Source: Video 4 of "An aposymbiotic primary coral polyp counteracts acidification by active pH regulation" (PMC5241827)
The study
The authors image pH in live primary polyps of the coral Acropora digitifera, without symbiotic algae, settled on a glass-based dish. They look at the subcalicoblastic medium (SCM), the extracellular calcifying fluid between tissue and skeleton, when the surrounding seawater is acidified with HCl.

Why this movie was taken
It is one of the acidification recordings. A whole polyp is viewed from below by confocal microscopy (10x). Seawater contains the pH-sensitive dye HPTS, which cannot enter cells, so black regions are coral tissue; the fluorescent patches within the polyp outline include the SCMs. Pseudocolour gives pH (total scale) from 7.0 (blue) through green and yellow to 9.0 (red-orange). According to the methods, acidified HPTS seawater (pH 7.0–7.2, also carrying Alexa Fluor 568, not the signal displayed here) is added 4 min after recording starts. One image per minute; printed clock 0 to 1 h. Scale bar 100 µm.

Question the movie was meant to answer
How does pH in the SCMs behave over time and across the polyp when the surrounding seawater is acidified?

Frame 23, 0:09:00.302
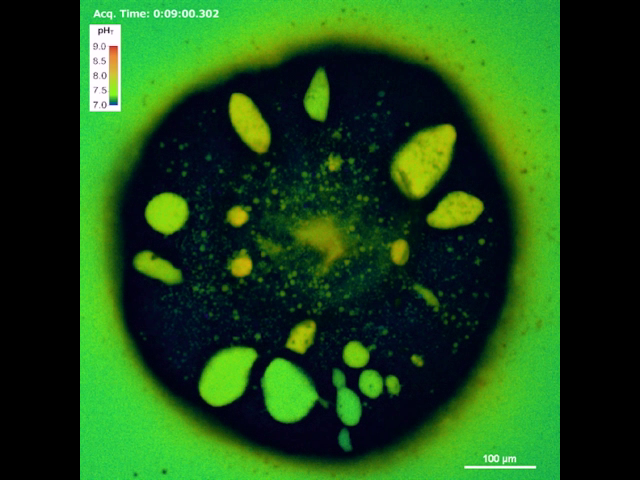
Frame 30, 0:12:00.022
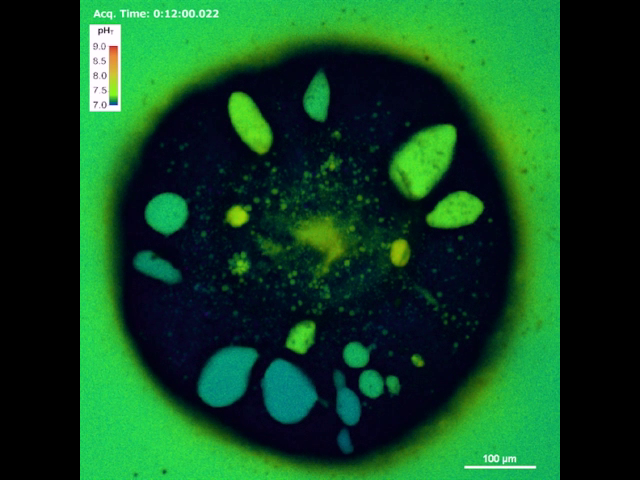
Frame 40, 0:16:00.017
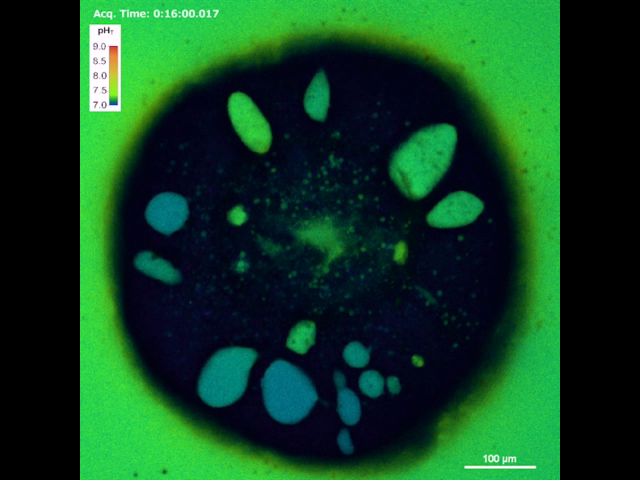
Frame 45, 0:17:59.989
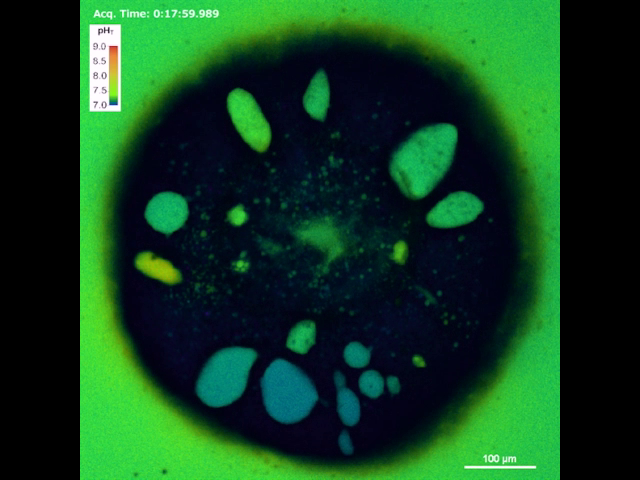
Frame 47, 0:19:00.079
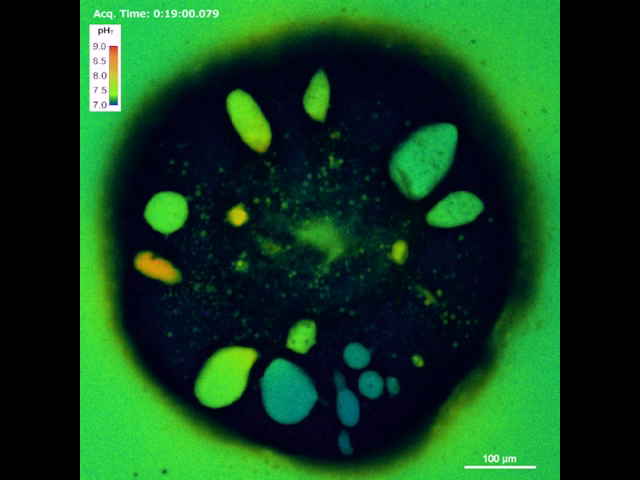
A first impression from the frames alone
SCM becomes more acidic than the surrounding seawater. Seen: from about minute 10-11 these pockets take a hue lower on the pH scale than the seawater in the same image, and hold it until recovery. Established: passive mixing with the imaged seawater would stop at its pH. Inference: trapped respiratory CO2, low SCM alkalinity at high CO2, protons from precipitation, or net acid transport into the SCM could carry it lower. A calcifying epithelium with a reversed gradient is unexpected. The difference is only about 0.1 unit, where the colour scale is coarse.

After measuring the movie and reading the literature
Coral calcifying pockets briefly turn more acidic than seawater
After acid was added to the water, at least eight of fifteen measured fluid pockets under one baby coral read more acidic than the water for several minutes and then recovered, which the source paper already states and plots.

Corals usually keep the fluid under their calcifying tissue more alkaline than seawater. The first reader saw several pockets in this polyp become more acidic than the water after acid was added.

The cause cannot be tested with this material. There are no raw channels, no in-pocket calibration, no dead polyp and no measurement of the fluid above the pockets. In the only other movie that can test the effect, it is absent: 0 of 7 pockets in Video 3 go below seawater.

In this movie the observation holds. I required a pocket to lie beyond every bulk seawater patch in the same image. No pocket passes before or just after acid is added. Eight of 15 pass clearly by frame 35 and later recover; three more pass slightly at frames 40-45; three never do. One tiny pocket passes but never recovers and is set aside. The colour bar suggests 0.1 unit, but it is coarse here; the authors' ratio plot shows roughly 0.2-0.3. The slender pocket recovers by frame 45, earlier than the first reader's range.

Tissue glow is not a complete explanation on present evidence. Edge and centre agree in all eight clear pockets, although the six weak or non-crossing pockets do have more acidic edges, and an even glow would escape this test.

My preferred cause is an inference: carbon dioxide or acid enters from a semi-closed space faster than the epithelium removes it. The pH falls below seawater while tracer dye in the pockets is only about half of the bath level, so pH ran ahead of the dye. This also argues against undiluted dosing liquid. In another coral the gut fluid can sit below seawater. Against a general rule, Acropora hyacinthus under steady acidification in darkness stays above seawater, 7.41 at 7.2. Low alkalinity, calibration error and active acid transport remain open. A reversed pH difference is seen; reversed transport is not shown.

The paper already reports all of this except a cause. Its text gives 0.1-0.3 units below seawater in five of 19 polyps, Fig. 3c plots it, and this movie's legend describes it. I looked at Figs 1-3, Fig. S1 and the legends. A possible order from the margin inward is weak, from one polyp. This is a true observation that the source paper states, so it scores low.

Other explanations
1. Tissue glow or blur lowering the ratio. Against: edge and centre hue agree within 0.003 in all eight clear pockets; the paper reports background below 5% and subtracted. For: tissue is bluish; in the six weak or non-crossing pockets edges do read more acidic, by 0.009-0.041. An even glow over a whole pocket would pass my edge test, and later recovery does not exclude it. About 15% for the eight, likely for the tiny one, possible for the three slight ones.
2. Undiluted dosing liquid (pH 7.0-7.2) reaching the pockets: the pH fits. Against: it carries more dye than the bath, but pocket dye is about half of bath. About 10%; slow dye entry keeps it open.
3. Acid seawater rim at the margin: hue next to the margin is toward higher pH, so no support in the imaged plane; blur weakens this, and fluid above is unseen.
4. Lower alkalinity in the pocket at the same CO2: possible, unmeasured; about 15%.
5. Protons from precipitation: should slow near pH 7.1 (established chemistry); about 5%.
6. Net active acid transport into the pocket: no evidence either way; about 10%.
7. Calibration differing between pocket and free seawater: calibrated in solution only; not excluded. Display compression alone is excluded as the cause, since Fig. 3c keeps the sign.

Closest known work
PMC5241827 (opened, read in full): same movie, same finding, with count and plot. Left as new: nothing established.
PMC6379376 (opened; results read): steady acidification; Acropora hyacinthus calcifying fluid 7.41 in the dark at seawater 7.2, so above seawater; no acid pulse.
PMC10904758 (opened by passages): Stylophora coelenteron about 0.4 below seawater in dark or symbiont-poor tissue; different compartment, no acid pulse.
PMC3103511 (opened by passages): calcifying fluid above seawater in light and dark; opposite sign.
PMC5593875 (opened by passages): octocoral calcifying fluid similar to seawater, gastrodermal canals lower.

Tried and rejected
Went against my reading: Video 3 shows no dip (0 of 7); edges read more acidic than centres in 6 of 15 pockets; three of the twelve crossings are slight; the tiny pocket never recovers; depth is not significantly related to margin distance; Acropora hyacinthus in steady acidification stays above seawater.
Rejected: colour-bar pH as the size of the effect; undiluted dosing liquid as a leading cause, after reading the dye plot; sample boxes first placed off the pockets in Video 3 (discarded, redone). Literature searches found no second paper with the same result, but cover titles and abstracts only.

